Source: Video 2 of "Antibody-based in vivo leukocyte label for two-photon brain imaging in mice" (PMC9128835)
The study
The authors inject fluorophore-conjugated anti-CD45.2 antibody into the bloodstream of BALB/c mice and test dose, blood cell counts and two-photon imaging of leukocytes in vessels of the cerebral cortex.

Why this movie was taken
It tests a dye pair made from easily available reagents. It shows a single two-colour field in the somatosensory cortex of a living, isoflurane-anaesthetised mouse, seen through a cranial window (most experiments used a thinned skull; the type and depth are not stated for this movie). Red is most likely Texas Red 70 kDa dextran, injected to fill the vessel lumen. Green is most likely FITC-conjugated anti-CD45.2, which binds a surface protein of leukocytes; the imaging dose was 0.4 mg/kg. No stroke is described for this part of the study. 56 frames; frame interval not stated, no clock. Scale bar 50 µm.

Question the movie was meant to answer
What does the antibody signal look like with this dye pair, and where is it, and how does it behave, relative to the vessels over time?

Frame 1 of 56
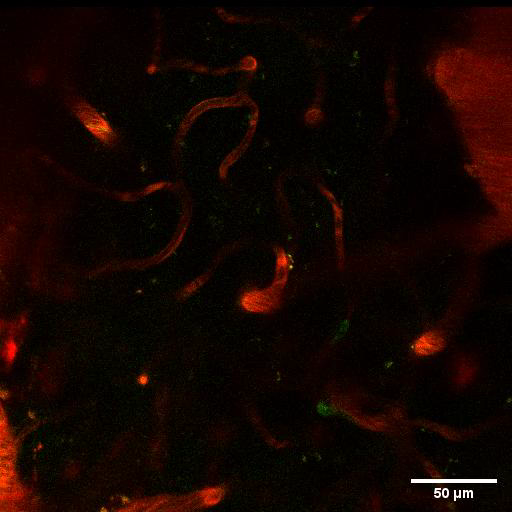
The system is the microcirculation of the living mouse cortex. Large vessels at the edges of the field feed or drain a mesh of winding capillaries about 4–8 µm wide, barely the width of a blood cell. Dextran, probably Texas Red 70 kDa, marks the plasma. Sharp vessel outlines against dark tissue show that the blood–brain barrier is largely holding it in. Red cells exclude the dye, so the streaks in wider vessels and the patchy filling of capillaries probably reflect passing red cells, meaning the blood is flowing, though one frame cannot prove it.

Leukocytes are far rarer than red cells, and they are stiffer and larger, so they can slow or lodge in capillaries. In venules, selectins and integrins let them roll and adhere. The anti-CD45.2 antibody should bind their surface, and the experiment asks whether it picks them out and whether they flow, pause or stay.

At this moment two antibody-positive bodies lie at the faint ends of capillary segments. The lower one is compact, roughly 10 µm across; the upper one is drawn out to about 14 µm long and 6 µm wide, as a leukocyte moulded to a capillary would be. Their size and position suit leukocytes held in capillaries, but perivascular cells remain possible. The small scattered specks are too small for whole cells. Those bright in both channels, such as the cluster beside the curved vessel, are probably autofluorescent lipofuscin-like granules.

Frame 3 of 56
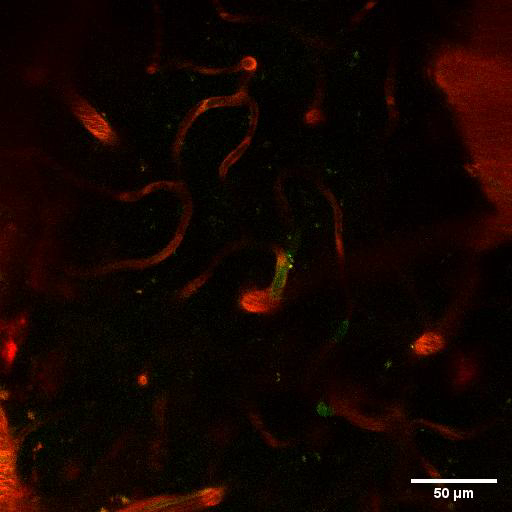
Leukocytes are now passing through the small vessels while two antibody-positive cells stay put. One labelled body fills the segment beside the lower held cell for a single frame, then is gone and dextran refills the lumen. Another then appears inside the curved vessel, partly replacing the dextran there, which places this signal in the bloodstream. Each passing body spans about 25–35 µm, too long for one leukocyte at that width, so movement during the scan probably stretched its image; a short train of cells is also possible.

The two held bodies, one compact and one elongated, have not shifted, so they are arrested at least over this interval. Because a cell crossed the segment right beside the lower one, that body does not block this path; it may sit in a side branch, adhere to the wall or lie just outside.

The dextran patches in the capillaries rearrange between frames, supporting ongoing flow, while the two-channel specks beside the curved vessel stay fixed, as expected of autofluorescent granules.

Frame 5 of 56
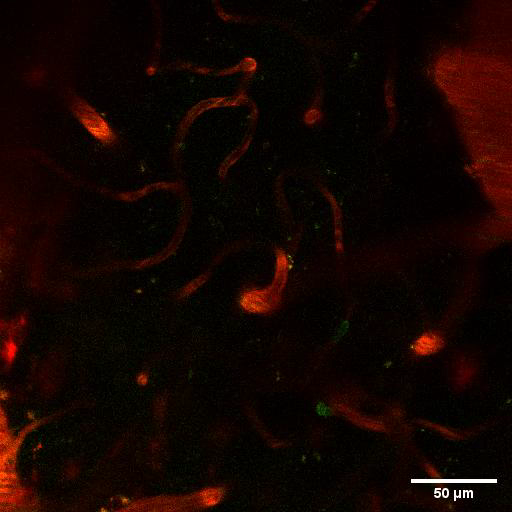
Leukocytes keep passing one at a time through separate branches while the two arrested cells hold their places. The labelled body in the curved vessel has gone by the next frame and dextran refills the lumen, so that cell was in transit and left no lasting block. In that same frame another labelled cell fills the capillary just beyond the junction near the lower held cell, then it too is gone. It is about 15 µm long and nearly as wide as the lumen, with little dextran alongside: what one leukocyte squeezed into a sausage shape would look like, though scan distortion could contribute.

Plasma also redistributes. One limb of the looped capillary brightens and dims again, while a side branch of the large edge vessel fills with dextran. Red cells and plasma probably share unevenly at branch points, so local hematocrit fluctuates; no labelled cell is seen causing these changes. The held cells keep their shape and position, consistent with firm lodging or adhesion, but a site outside the lumen is still possible.

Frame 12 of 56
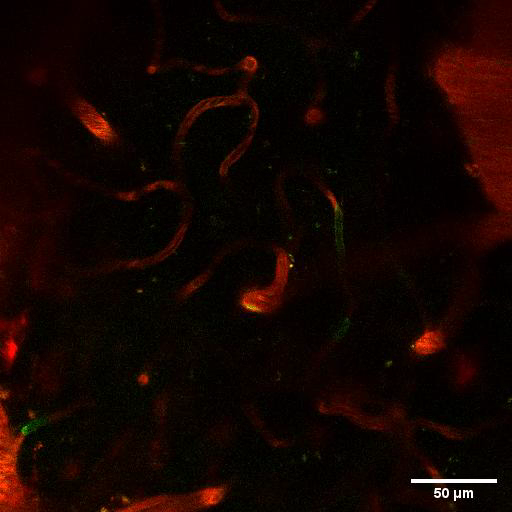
The lower held leukocyte has let go. It keeps its place until it shrinks and dims, then vanishes one frame later, and dextran now reaches the tip of the segment where it sat. This favours a cell lodged or adhering inside the lumen over the perivascular alternative I left open, though a slip out of focus is possible. Pressure from upstream probably pushed it free once it deformed or its adhesion failed.

The upper cell stays. A labelled body about 25 µm long now displaces dextran in the capillary leading to it, so it may be squeezing toward or away from that cell; one frame gives no direction.

Elsewhere, leukocytes cross the oblique vessel, curved vessel and loop for single frames, as thin streaks in wider lumens, where faster flow probably shears the scan, and plugs in capillaries. One appears in the large edge vessel's side branch, then one inside that vessel near the branch: if the same cell, blood drains into it, suggesting a venule. Another labelled cell now sits at that branch's mouth.

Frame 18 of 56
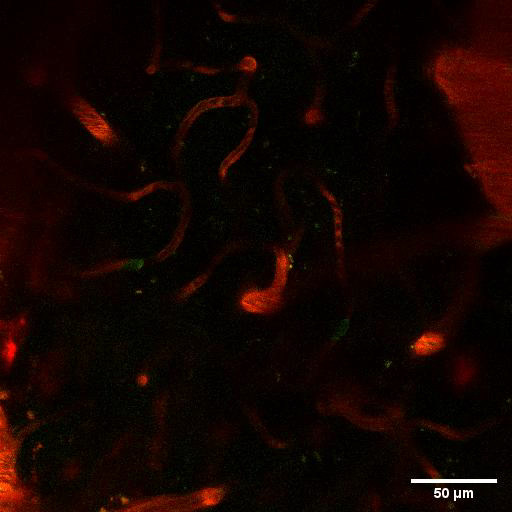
The remaining held leukocyte stays put while blood still moves through the capillary leading to it. The elongated labelled body there is gone one frame later and dextran refills the lumen, so that cell was in transit; its exit route and direction are not visible. The refilled segment now looks beaded, as if red cells are passing in single file. Continued flow suggests the held cell leaves room past it, or that blood leaves by a branch just before it.

The cell at the mouth of the large vessel's side branch also clears in one frame, so it was not firmly adherent. Brief labelled streaks recur in the oblique and curved vessels, consistent with separate leukocytes in faster flow.

A new leukocyte, about 12 µm long, now plugs the winding capillary, with a dextran-poor gap on one side and bright plasma on the other. In other capillary beds, red cells queue behind slower leukocytes; the gap may be such a queue, but one frame cannot show direction or whether the cell will lodge.

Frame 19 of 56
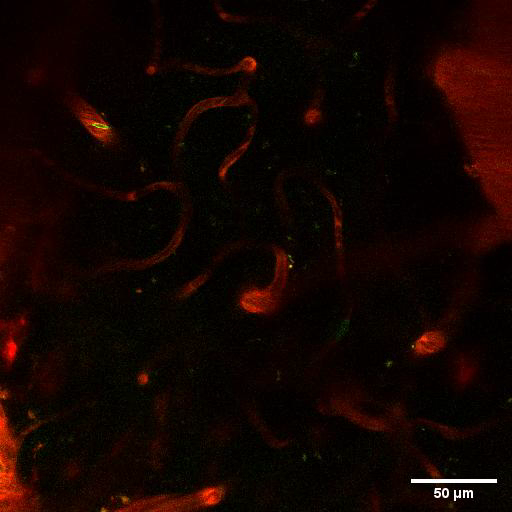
The leukocyte in the winding capillary has moved on within one frame interval, so its plug was a brief transit and it did not lodge there. Dextran now runs unbroken through the spot it filled, and the dextran-poor gap beside it has closed. The plasma on its other side has also dimmed. That fits a slow, stiff cell with red cells backed up behind it and a red-cell-poor pocket ahead, a pattern described in other capillary beds. The direction of travel remains a guess.

The held leukocyte keeps its place, while the beaded filling of the capillary above it rearranges, so blood is still moving there. Faint dextran lies on both sides of the cell, along one continuous path. This favours a cell inside the lumen, partway along a capillary, and plasma probably seeps past it.

In the wider oblique vessel another leukocyte is caught as a thin streak, as expected from faster flow during the scan.

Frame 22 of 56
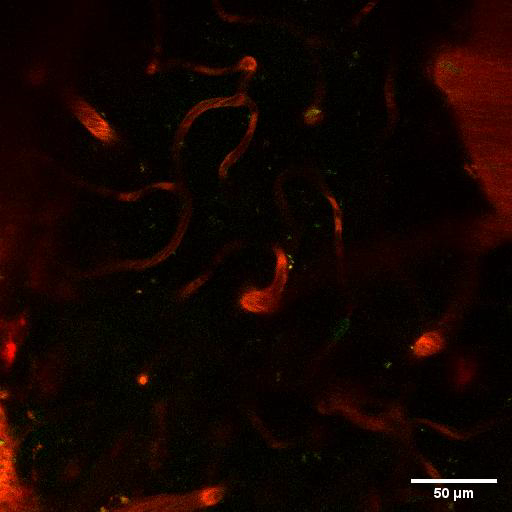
Free leukocytes keep crossing the network without lodging, while the single held cell stays in place. The streak in the oblique vessel is gone by the next frame. A labelled body about 12 µm long then fills the lower limb of the winding capillary, with a short dextran-poor gap on one side. One frame later dextran has refilled both. This resembles the earlier plug and supports crowded red cells beside a slow leukocyte, though the direction is still unknown.

Now a leukocyte occupies half of a small vessel seen end-on, with dextran filling the rest, so it lies inside the lumen and is not blocking it.

In the large edge vessel, antibody signal appears near the wall as a faint streak, then as a patch about 13 µm wide at nearly the same spot. One cell rolling or briefly adhering could explain this, but so could two separate passers-by; later frames must show whether it stays.

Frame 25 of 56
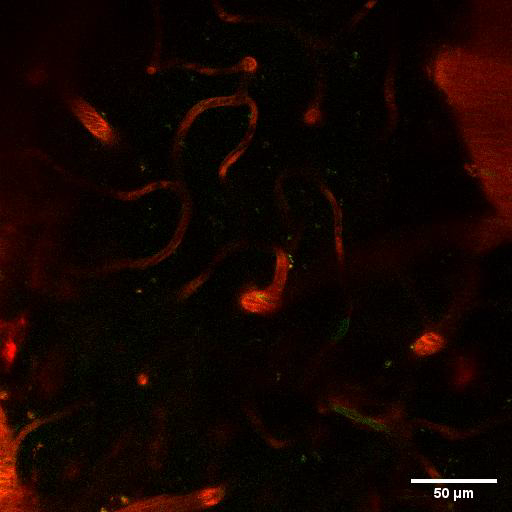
Leukocytes in transit still differ sharply from the single held cell, which has kept its position, with faint dextran on both sides. The patch at the wall of the broad edge vessel does not stay where it was: it next appears about 9 µm farther along the wall as an elongated streak hugging the edge, then is gone one frame later. That rules out lasting firm adhesion there. One leukocyte rolling along the wall would fit, but separate near-wall passers-by would too. A small labelled patch then shows near the same wall well away from that spot.

The cell in the end-on vessel also clears, while labelled signal fills a much narrower end-on capillary for one frame before dextran returns over the next two. That small lumen was probably occupied by a passing leukocyte, without lasting blockage.

Now an elongated labelled body, about 35 µm long, replaces much of the dextran in the lower vessel near its junction; motion during the scan probably lengthens it, though a train of cells is possible. A smaller streak lies within the curved vessel's dextran.

The side branch of the other edge vessel refills with dextran without a visible labelled cell, probably because fewer red cells occupy it now; a small focus shift could contribute.

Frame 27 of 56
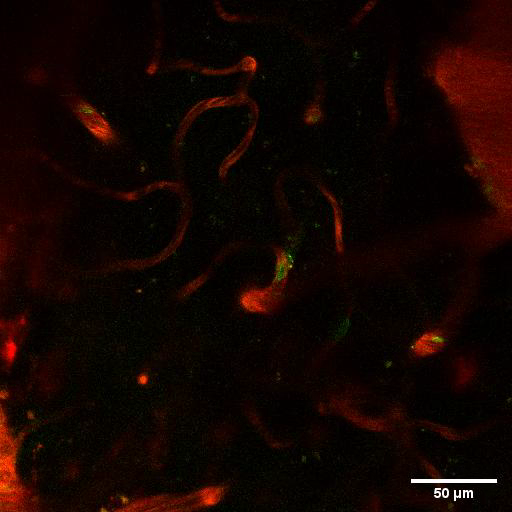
Leukocyte traffic arrives in irregular bursts, while the one held cell stays in place. The long body in the lower vessel and the streak in the curved vessel both clear within one frame and dextran refills, so neither blocked its vessel. That frame is almost free of passing cells, yet in the next labelled signal appears in several vessels at once, probably by chance since they look separate.

In the curved vessel's narrow limb, a labelled body about 15 µm long lies with dextran beside it, and fainter signal extends toward the thin branch above. One or more cells may be crossing this junction, direction unknown. The fixed granules just outside the wall have not moved, so the new signal is distinct from them.

Faint signal also returns along the wall of the broad edge vessel. This hints at repeated near-wall passage, but not firm adhesion.

Above the held cell, dextran now ends abruptly and dims toward it, probably because red cells occupy that stretch. One frame cannot show whether flow has stalled.

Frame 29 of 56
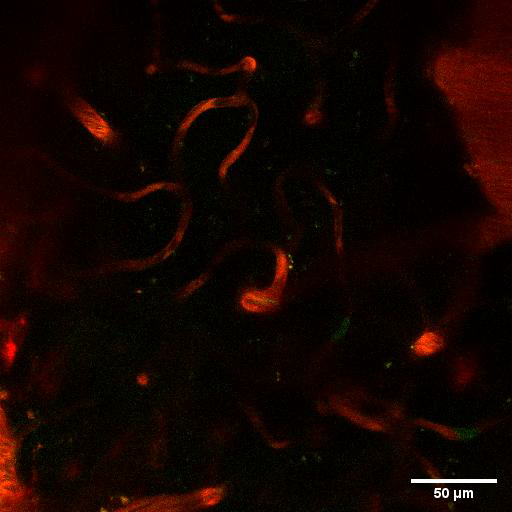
Leukocytes keep passing through in separate, brief transits, and the held cell still has not moved. The labelled body in the curved vessel clears within one frame, so it crossed the junction without lodging. Next, two capillary-sized lumens each carry a labelled plug about 15–18 µm long, one in the winding capillary's lower limb and one in the large edge vessel's side branch, and both are gone a frame later. The plug in the winding capillary again has a dextran-poor stretch on the side toward the bend and brighter plasma on its outer side, like the earlier plugs there. That repeats what red cells backed up behind a slow leukocyte travelling outward would produce, though the travel itself is not seen. A fainter labelled body also crosses a thin branch near the held cell for one frame.

Another leukocyte, about 13 µm long, now fills the capillary beyond the lower junction, with bright plasma on the junction side and little beyond. Whether it will lodge is not yet clear. A thin streak in the curved vessel's wide end leaves dextran around it, consistent with faster transit.

Signal along the broad edge vessel's wall has largely gone again, arguing against firm adhesion. Above the held cell, the dextran pattern rearranges, so that capillary has not stalled.

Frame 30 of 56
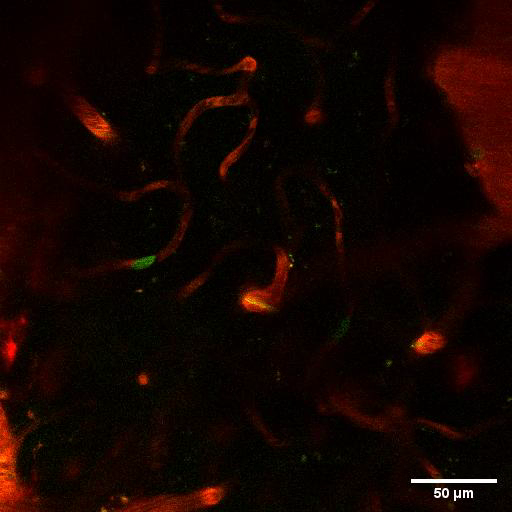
The leukocyte beyond the lower junction has moved on and dextran has refilled its capillary, so it was passing through and did not lodge. Another leukocyte, about 14 µm long, now fills the winding capillary's lower limb almost wall to wall, replacing the plasma dye there. This limb has carried similar plugs before, so leukocytes repeatedly use this route. Plasma is bright on the cell's outer side, as with most earlier plugs, but this time dextran also abuts the side toward the bend with no clear gap. So red cells do not always bunch beside a leukocyte there, perhaps because few happened to be following this one.

In the curved vessel's wide end, a brighter labelled streak overlaps dextran. A passing cell with plasma above or below it fits best. A streak also lay here one frame ago, so this could be a second cell or one slow cell.

Faint signal returns beside the broad edge vessel's wall, still without showing adhesion. The held cell stays put, with faint dextran on both sides, supporting a site inside the lumen with some plasma seeping past.

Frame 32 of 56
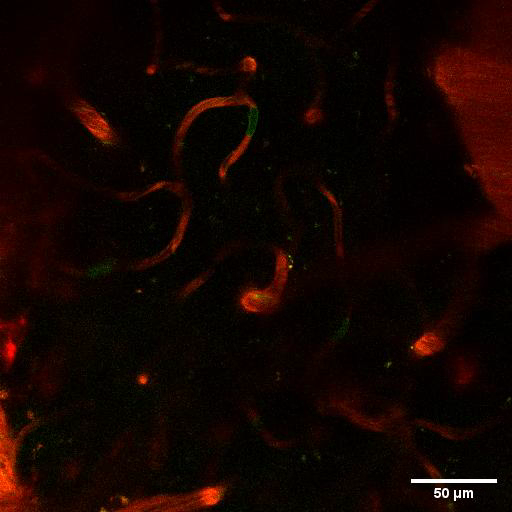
Leukocytes still cross the capillary bed one by one, and the held cell stays where it was. The cell in the winding capillary's lower limb left within one frame and dextran refilled the lumen. Another labelled body now lies farther along that limb, toward its dim end, again with a dextran-poor stretch on the side toward the bend. Because the limb was clear in between, this is probably a second leukocyte, although one cell that briefly left the focal plane is possible.

A leukocyte also appeared at the arch of the capillary leading to the held cell, then vanished as dextran returned. No second cell has stacked up against the held one, so this cell either went the other way, took an unseen branch or squeezed past.

In the loop's narrow limb, a body about 22 µm long and 6 µm wide now replaces the dextran, with bright plasma at both ends. This suits a leukocyte moulded to the lumen, its image perhaps stretched a little by movement during the scan.

The curved vessel's streak cleared, then faintly returned, which favours separate passers-by over adhesion.

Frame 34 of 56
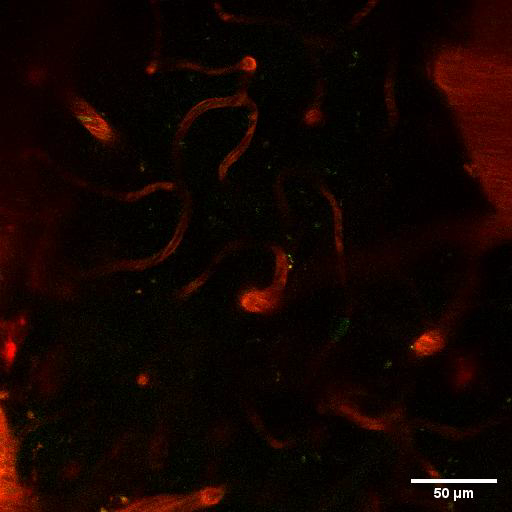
The leukocytes that occupied the capillaries have cleared within one frame, so even cells moulded to the full lumen were only passing through. The one in the loop's narrow limb left no visible block. Dextran returned there dimly at first, then more strongly a frame later, probably because a stretch of crowded red cells followed and was in turn replaced by plasma. The labelled body in the winding capillary's lower limb also left, and dextran now runs unbroken through its site. The curved vessel's streak cleared too, further weakening the case for adhesion there.

A new thin streak overlaps the dextran in the oblique vessel, probably another leukocyte in faster flow.

The held cell remains fixed, yet the bright plasma stretch above it first lies lower along the capillary, then spreads out, with a faint thread reaching close to the cell. Blood therefore still moves up to, or very near, this site. Lasting retention is still a single-cell event, not a network-wide stall.

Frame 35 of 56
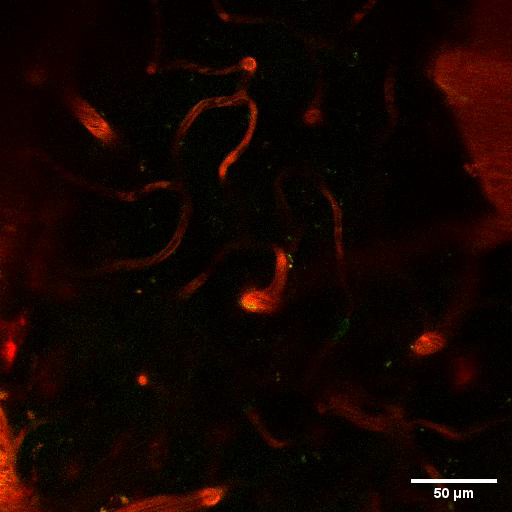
Leukocyte traffic goes on as brief single passages, and the held cell remains at its site. The streak in the oblique vessel is gone and plasma with fine dark striping, probably from moving red cells, fills its place, so that leukocyte was in transit. A new short streak overlaps bright dextran at the curved vessel's wide end. This spot has been repeatedly occupied and cleared, so another passer-by is likelier than adhesion.

The held cell keeps its size as well as its place, about 6 µm wide as before, so it shows no sign of being squeezed loose, unlike the lower cell, which shrank one frame before it vanished. A faint dextran thread reaches almost to it, so plasma still comes near the site.

In the loop's narrow limb dextran brightens along its length, and it also brightens in the capillary beyond the lower junction. Neither shows a labelled cell, so red cells have probably given way to plasma. Faint antibody signal at the tip of a short lower capillary segment is too weak to call a leukocyte yet.

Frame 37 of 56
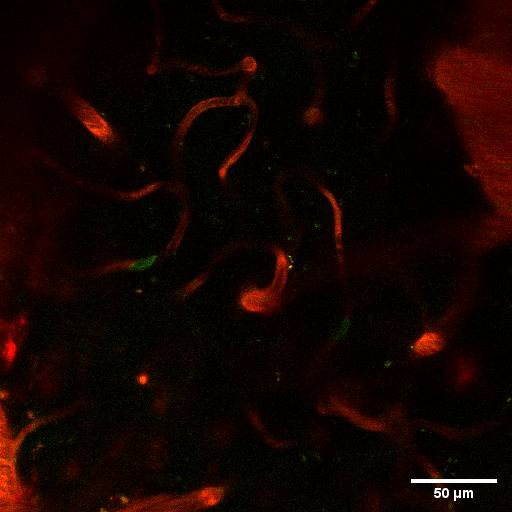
Another leukocyte has entered the winding capillary's lower limb, while the held cell stays put. The new cell is about 15 µm long and 7 µm wide, fills the lumen and replaces the dextran that ran through this spot one frame earlier. Dextran is brighter against its outer end, with a short dim gap on the side toward the bend. If red cells are crowding behind it and plasma is running ahead, it is travelling outward from the bend, but that direction is inferred, not seen.

At the curved vessel's wide end, labelled signal persists for one more frame, shifted and more elongated, then clears. One slow cell or two successive passers-by could explain this; neither adhered lastingly.

The held cell keeps its size and outline, so it shows no sign of release. Plasma brightens in the capillary above it, so blood there is still exchanging. The faint signal at the short lower segment's tip vanished within one frame and cannot be counted as a held leukocyte.

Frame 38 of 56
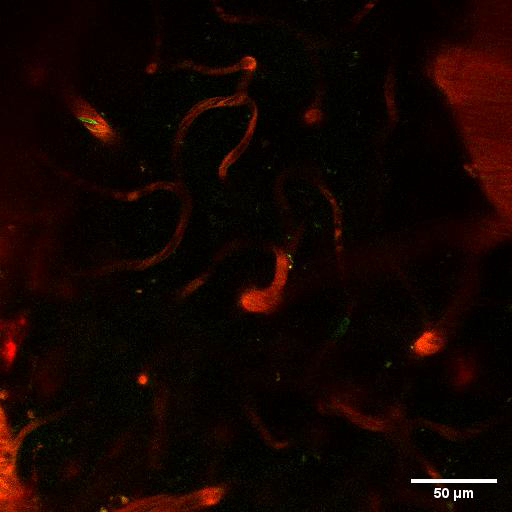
The leukocyte in the winding capillary's lower limb has moved on within one frame, so filling the lumen again did not mean lodging. Dextran now runs continuously through its site. The short dim gap toward the bend has closed and the brighter plasma at the outer end has faded, as expected if both were parts of a temporary pile-up and plasma pocket around a slow cell. The exit itself was not captured, so direction remains a guess.

In the oblique vessel, another leukocyte appears as a thin streak about 12 µm long, tilted across the vessel's axis with dextran on both sides. Fast motion during the scan probably sheared it; it leaves most of the lumen open.

The held cell keeps its place, still with no sign of release. Above it, the bright plasma column has broken into dimmer beads, probably red cells re-entering in single file. Dextran also fills the thin branch above the curved vessel without a labelled cell, consistent with shifting local hematocrit.

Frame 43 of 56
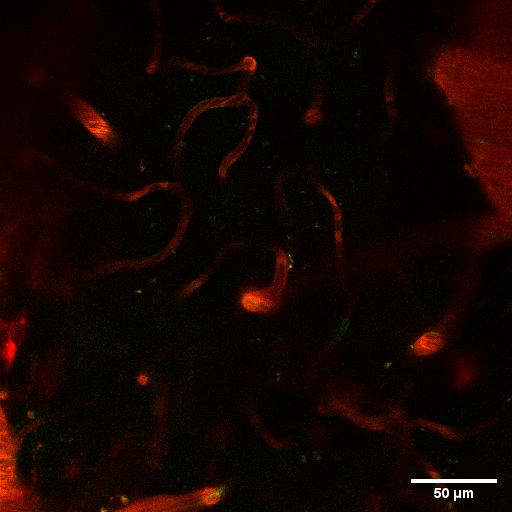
Leukocytes keep using the capillary that leads to the held cell without freeing it or piling up against it. A labelled body about 25 µm long fills that capillary, with bright plasma above it and little below. Its edges look brighter than its core, as expected of an antibody on the cell surface. By the next frame it is gone, and dextran runs down toward the held cell, which has not moved. The traveller either squeezed past, took an unseen branch or moved away; its direction was not captured.

Earlier, another leukocyte crossed where the loop meets the winding capillary. Faint label trailed into a dextran-poor limb, so this junction carries cells between the two. Labelled bodies also passed briefly through the end-on vessel and the large edge vessel's side branch, leaving no lasting signal.

Label now overlaps bright dextran at the tip of the lower edge vessel, probably another passer-by, though one frame cannot exclude adhesion.

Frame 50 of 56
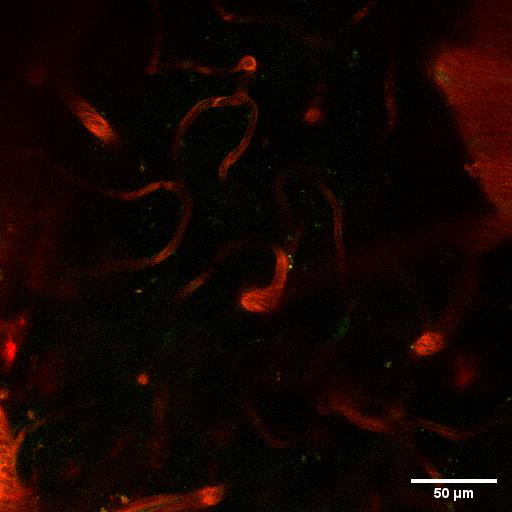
Leukocytes still pass through singly, and the one held cell remains where it was. The label at the lower edge vessel's tip cleared within one frame, so that was a passer-by; a long thin streak later crosses the same vessel for one frame. Thin streaks also crossed the oblique vessel and the curved vessel's wide end, as expected from faster flow. A small labelled body sits for one frame within about 10 µm of where the lower held cell used to be, then clears, so leukocytes still use that lumen.

The winding capillary carried two bodies about 20 µm long, one at the bend and one in the lower limb, each filling the lumen. Dextran refilled the vessel between them, so they are probably separate leukocytes. Both had much brighter plasma on the outer side and slightly dimmer plasma toward the bend, as most earlier plugs did. This repeated asymmetry strengthens the inference that cells travel outward from the bend, with red cells crowding behind.

Label also stretched briefly from the curved vessel's narrow limb into the thin branch above, supporting passage of one or more leukocytes across that junction.

Signal at the broad edge vessel's wall comes and goes, again not firm adhesion. A faint new body away from visible vessels is probably a leukocyte in an out-of-focus capillary.

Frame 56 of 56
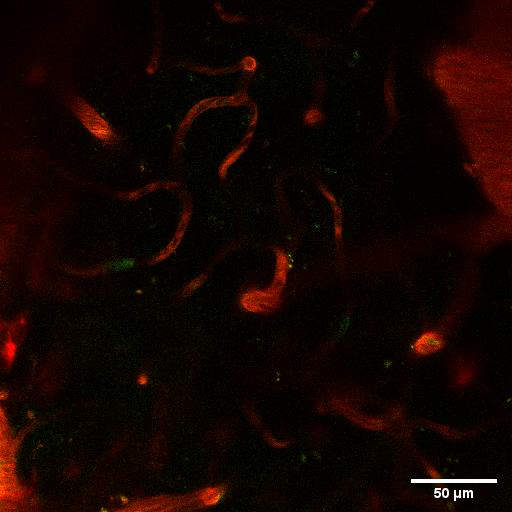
The site where the lower leukocyte was once held takes in another cell, but only for a moment. In the lower vessel a labelled body first lies elongated near the dim end, then appears about 6 µm farther on as a compact body about 10 µm across, at the very spot and nearly the shape of the earlier held cell, then is gone with dextran back in its place. One leukocyte leaving that way fits best, though two successive cells are possible. This places the site inside the lumen, probably where the vessel turns out of the focal plane, so a cell there is seen nearly end-on. The route alone does not trap cells, so the earlier one was probably held by its own stiffness or adhesion.

The upper held leukocyte stays to the last frame, but it shortens by about 3 µm, mainly at its lower end. Nearby granules keep their brightness, so bleaching is unlikely; the cell may be deforming, or its lower end tilting out of focus. It has not released. Beads of plasma still rearrange above it, so blood still reaches or nearly reaches it.

A leukocyte about 12–15 µm long now fills the winding capillary's lower limb, its dextran-poor gap again toward the bend, supporting outward travel. Label also overlaps dextran in the wider round vessel beyond the held cell. The faint body away from vessels vanished within one frame, as expected of a passer-by.

Overall, the antibody signal behaves mainly as circulating leukocytes, with retention the exception; without a known frame interval, dwell times remain unknown.

